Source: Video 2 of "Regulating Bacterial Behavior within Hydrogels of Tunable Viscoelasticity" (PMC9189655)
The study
The authors embed E. coli (ClearColi BL21(DE3), carrying plasmid pUC19 for ampicillin resistance) in Pluronic F127 hydrogels made with different proportions of Pluronic diacrylate, which adds permanent covalent crosslinks on light exposure. They test whether the mechanical properties of the gel affect what the enclosed bacteria do.

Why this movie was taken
It is one of a set of five, one per gel composition (DA 0, 25, 50, 75 and 100; the number is the percentage of diacrylate). By its number this file is the DA 25 gel, though no label in the frames confirms the composition. Bacteria were mixed at low density into a 30% w/v gel in LB medium inside a microchannel and kept at 37 °C without medium exchange. Single bright-field view, 20× objective, no fluorescent marker, focal plane about halfway up the channel. Frames are 15 min apart; the printed clock runs from 00:30 to 08:45 h. Scale bar 10 µm.

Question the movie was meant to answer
What happens over several hours to a bacterium enclosed in this gel, in number of cells, size, shape and arrangement, and when do any changes occur?

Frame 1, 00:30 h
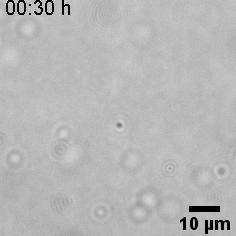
A single E. coli cell sits enclosed in the gel near mid-channel, apparently not yet grown into a colony: it is one compact, sharply focused body about 2 µm long, the size of a single short rod or one seen partly end-on. The fainter, ringed spots around it are probably other bacteria at other depths, so the gel holds scattered, well-separated founders, although a few of these spots could be debris.

Pluronic F127 at 30% packs into micelles held together by reversible contacts. The diacrylate fraction, presumably 25% here, adds covalent links that limit how far the gel can flow and rearrange. Its pores are far smaller than a bacterium, so the cell should be held in place while LB nutrients and oxygen diffuse to it. E. coli normally grows by inserting new wall material along its sides under turgor pressure, then divides at mid-cell. In liquid the daughters drift apart; here they would have to push the gel aside and would probably stay together as a clone.

The experiment therefore asks whether growth force can make room in this matrix, and how confinement shapes the descendants. One frame cannot show whether this cell is in lag or already elongating; viability also remains to be shown.

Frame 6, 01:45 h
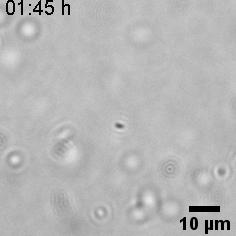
The founder cell is alive and growing. It lengthens along one axis from about 2 to 3 µm while its width barely changes, as expected if new wall is being inserted along the sides of the rod. Its projected length scarcely changes until about 01:00, but it already darkens in that half hour, by about a third in total contrast, at roughly the pace it keeps afterwards. A rod standing steeply to the focal plane could grow unseen in this way and then tilt into view, so a true lag is not established; settling of focus as the gel warms could also add contrast.

The out-of-focus neighbours gain contrast from the first interval too, and one left of the founder becomes oblong, so growth is probably shared, although slight focus drift could contribute. The founder's centre stays in place, so the gel holds it while yielding locally to its extension.

No division is resolved. A well-fed E. coli in LB can double in 20–30 minutes; this slower start could reflect early adaptation, the slower growth reported for ClearColi with its truncated LPS, or gel resistance, which this movie alone cannot separate.

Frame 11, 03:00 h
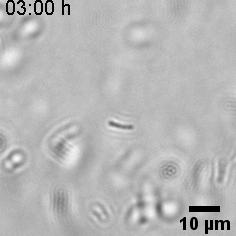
The founder's lineage is now in sustained growth, and its descendants stay in one file. The rod lengthens from about 3 to 8 µm in 75 minutes at nearly constant width, gaining more in each successive interval. This is roughly exponential, with a length doubling near 50 minutes, as expected when wall synthesis scales with existing biomass. Both ends advance, so the line is pushing into gel at each tip.

From 02:15, when the rod is about 4 µm long, a paler point sits near its middle and stays there as it lengthens, and by 03:00 the line is faintly uneven in several places. The first may be the founder's first division site, so the 8 µm line is probably several daughters joined end to end. Rod ends can look darker in bright field, so no septum is proven and a partly undivided filament remains possible. A slight bend is detectable by about 02:45 and deepens by 03:00; it could be early buckling as the gel resists the tips, or a hinge between daughters.

Neighbours stretch from round spots into streaks along different axes, which supports shared growth and makes focus drift an unlikely sole cause. Sideways gel confinement, possibly with incomplete daughter separation, probably keeps the file aligned.

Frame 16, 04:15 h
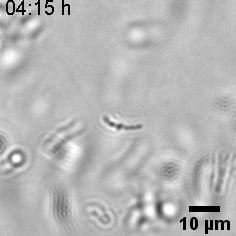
The founder's lineage is becoming a chain of short cells while its lengthening slows. The file keeps its earlier pace only until about 03:15, slows by 03:30, and then brakes sharply: it grows from about 8 to 12 µm by 03:45 but gains less than 1 µm more by 04:15. From 03:45 it looks clearly beaded, with units roughly 2–3 µm long. These are probably daughters separated by constrictions, which weakens the undivided-filament reading, although exact cell number is unresolved.

Division continuing while elongation slows would shorten the cells, as in E. coli approaching stationary phase. Oxygen or nutrient depletion in the unexchanged channel could explain this. In the companion movie of the gel without covalent crosslinks, a similar chain also brakes after 03:45, at about 15 µm, so crosslinks alone are unlikely to set the timing. This chain's slowing from 03:15 still leaves room for added gel resistance.

A dark node appears at the bend within one interval, at 03:45, and a second beside it by 04:15, while the far arm keeps its shade. The bend deepens around them, so the file is probably buckling at division sites, with daughters tilting or overlapping in depth and hiding some growth. Neighbouring clones hold their outlines after 03:45 but still gain contrast, more slowly than before.

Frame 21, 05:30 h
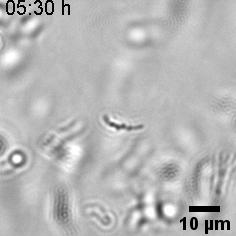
The lineage has slowed to a crawl, but its cells are still rearranging within the chain. The file gains about 0.7 µm end to end in 75 minutes, and about 1 µm measured along its kinked path, while its middle changes from a bend around two nodes to a zigzag with several. Most of this kinking is complete by about 04:45–05:00, and the overall bend keeps deepening slowly.

The closer nodes, now about 2 µm apart mid-chain, probably mark late septa maturing into constrictions, leaving shorter cells that can hinge. The middle also darkens by about a quarter while the far arm does not, so this is no general focus change: daughters there are probably tilting up or overlapping in depth. Residual growth between tips held by the gel would push them that way, and length in the plane then understates it. Exact cell number remains unresolved.

Neighbouring clones hold their outlines but keep gaining contrast, roughly a tenth or more, and compact dark knots emerge in the clone nearest the founder. They too are slowing rather than stopped, perhaps folding or filling in. The shared slowdown fits oxygen or nutrient depletion in the unexchanged channel, but all these clones share the same gel, so mechanical resistance is not excluded. The founder's daughters still project as one bent file, with no sign of dispersal.

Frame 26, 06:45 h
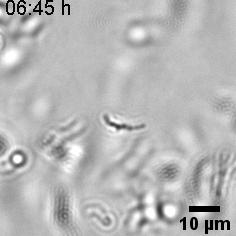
The lineage is now close to arrest, with only a slow creep left in the chain. Its end-to-end length rises by roughly half a micrometre to about 14 µm, mostly at the tip farther from the bend, which advances until about 06:30 and then stays put. A few percent in 75 minutes is far below the earlier doubling near 50 minutes.

The mid-chain nodes look less distinct, but not because the chain straightens: the kinks keep their amplitude and the overall bend deepens slightly. Instead the stretches between nodes darken until they nearly merge, while the far arm stays as pale as before. Daughters in the middle are probably still tilting or overlapping in depth, so a little growth may be going into thickness rather than length. Denser cytoplasm in resting cells would also darken them, but should affect the arms as well.

Neighbouring clones hold their shape and position and gain only about another tenth in contrast, so the slowing remains shared. The cells are probably entering stationary phase, though mechanical resistance is still possible. Nothing indicates lysis, and the daughters have not separated; no second file is seen side by side, but one lying above or below the mid-chain could not be distinguished.

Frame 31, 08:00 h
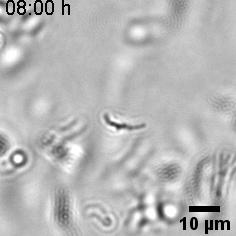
The lineage has stopped lengthening as far as this movie can resolve. Its tips, bend and mid-chain kinks keep their places relative to one another from 06:45 to 08:00, and the file remains about 14 µm long. The slow creep of the previous interval has therefore ended.

The middle of the chain still darkens slightly, by less than a tenth, while the far arm does not. Neighbouring clones likewise hold their outlines and gain only a few percent in contrast. A last trace of overlap in depth, or of condensation in the crowded middle cells, would both fit, so arrest in the plane comes a little before complete stillness. The persistent bend shows that the chain does not straighten once elongation stops, but it does not reveal whether the surrounding gel is still stressed or has relaxed around resting cells.

The daughters keep their outlines, so there is no sign of lysis, but bright-field cannot tell viable stationary-phase cells from dead intact ones. The long shared plateau fits nutrient or oxygen depletion. E. coli squeezed flat under flowing fresh LB kept its elongation rate (PMC4471898), so compression alone need not halt growth, although the stress here is unknown and a mechanical limit common to all the clones would look the same. Resumed growth after fresh medium would favour depletion.

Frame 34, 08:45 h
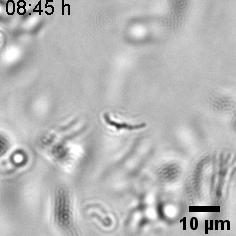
The lineage remains arrested: from 08:00 to 08:45 its tips, bend and mid-chain kinks keep their places, and the file is still about 14 µm long. Neighbouring clones are equally static, and even the slow gain in contrast has nearly stopped, so nothing suggests that growth is resuming, that cells are lysing or that daughters are escaping.

Most of the founder's lengthening therefore fell between about 01:00 and 03:45. Its projected length rose roughly seven- to eightfold, close to three doublings, and the file now shows about six or seven units some 2 µm apart, which would fit a founder that divided about three times. Both figures are rough: a tilted founder would look short at the start, and overlap in the dark mid-chain would hide cells at the end. The gel yielded enough for the chain to extend but kept the clone together.

Depletion in the unexchanged channel remains a plausible cause of arrest. In the companion gel without covalent crosslinks, a chain braked at a similar time but crept on to about 20 µm, so the crosslinks here may limit the late extension more than they set when growth slows. That compares one clone with one clone, and viability is untested.

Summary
Each E. coli enclosed in the gel founds a clone in place: turgor-driven wall growth lengthens the rods, while the gel gives way locally and keeps the descendants together. The sharply focused founder is about 2 µm long at 00:30. Its length changes little until about 01:00, but it already darkens, so early growth may be hidden in a tilted rod. It then elongates at nearly constant width, reaching 3 µm by 01:45 and 8 µm by 03:00, a doubling near 50 minutes. Growth slows from about 03:15 and brakes sharply after 03:45, at about 12 µm. The lineage now looks beaded, probably because division continues as elongation fades. Its bend becomes a zigzag between 03:45 and 05:00, and the mid-chain goes on darkening while the far arm does not, suggesting that daughters buckle and partly overlap in depth. One tip creeps on until about 06:30; the bent file then stays near 14 µm through 08:45. Neighbouring clones grow and slow on a similar schedule. Oxygen or nutrient depletion in the unexchanged channel is a plausible cause, but mechanical limitation by the gel is not excluded.

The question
Largely answered for one clone. A single founder becomes one bent file, with roughly seven- to eightfold more projected length; it neither disperses nor rounds into a compact colony. The frames at 00:30 and 03:00 show the main elongation, 03:45–04:15 the braking and beading, 05:30 the kinked chain, and 06:45–08:45 the arrest. Cell number is only approximate: about six or seven units some 2 µm apart are visible late, no septum is resolved, and cells may overlap mid-chain. Neighbours are too defocused to measure individually. The companion movies, one field each and composition taken from file number, add context: the clone followed without crosslinks also forms a chain, reaching about 20 µm, while those in the 50, 75 and 100 gels end as compact clusters. In other work with E. coli Nissle in this gel family, more crosslinking gave smaller colonies (PMC12152833).

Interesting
1. The clones slow together despite sparse seeding, and the contrast of growing cells rises fastest near 03:20–03:40 in the 0, 25, 50 and 75 gels alike. Timing that depends so little on crosslinking favours a shared oxygen or nutrient limit over the covalent network. Shared preparation, light exposure or the common physical gel could also matter. E. coli compressed in flowing fresh LB kept its elongation rate (PMC4471898). I am confident of the shared timing, moderately of depletion. Perfusing fresh, oxygenated medium, with an oxygen sensor and viability dyes, would test it.

2. The chain kinks most between 03:45 and 04:45, as elongation slows, and its middle then darkens for hours. Septa maturing into hinges could let compressed daughters buckle out of plane. The chain without crosslinks kinks too, so covalent links are not required. E. coli chains in a liquid crystal also buckle at local, sharply curved points (PMC13506060), though there the medium is ordered and the chains far longer. Kinking is clear, its mechanism only moderately likely. Membrane dye, an FtsZ reporter, three-dimensional imaging and tracer beads in the gel would test it.

3. Neighbouring clones extend along different axes, as the 03:00 and 05:30 frames show. Each founder's initial orientation, rather than a channel-wide gel alignment, may set its clone's axis. This is tentative, because defocus distorts the neighbours and the founder's own starting axis is unclear. Tracking many founders in three dimensions from before growth would test it.

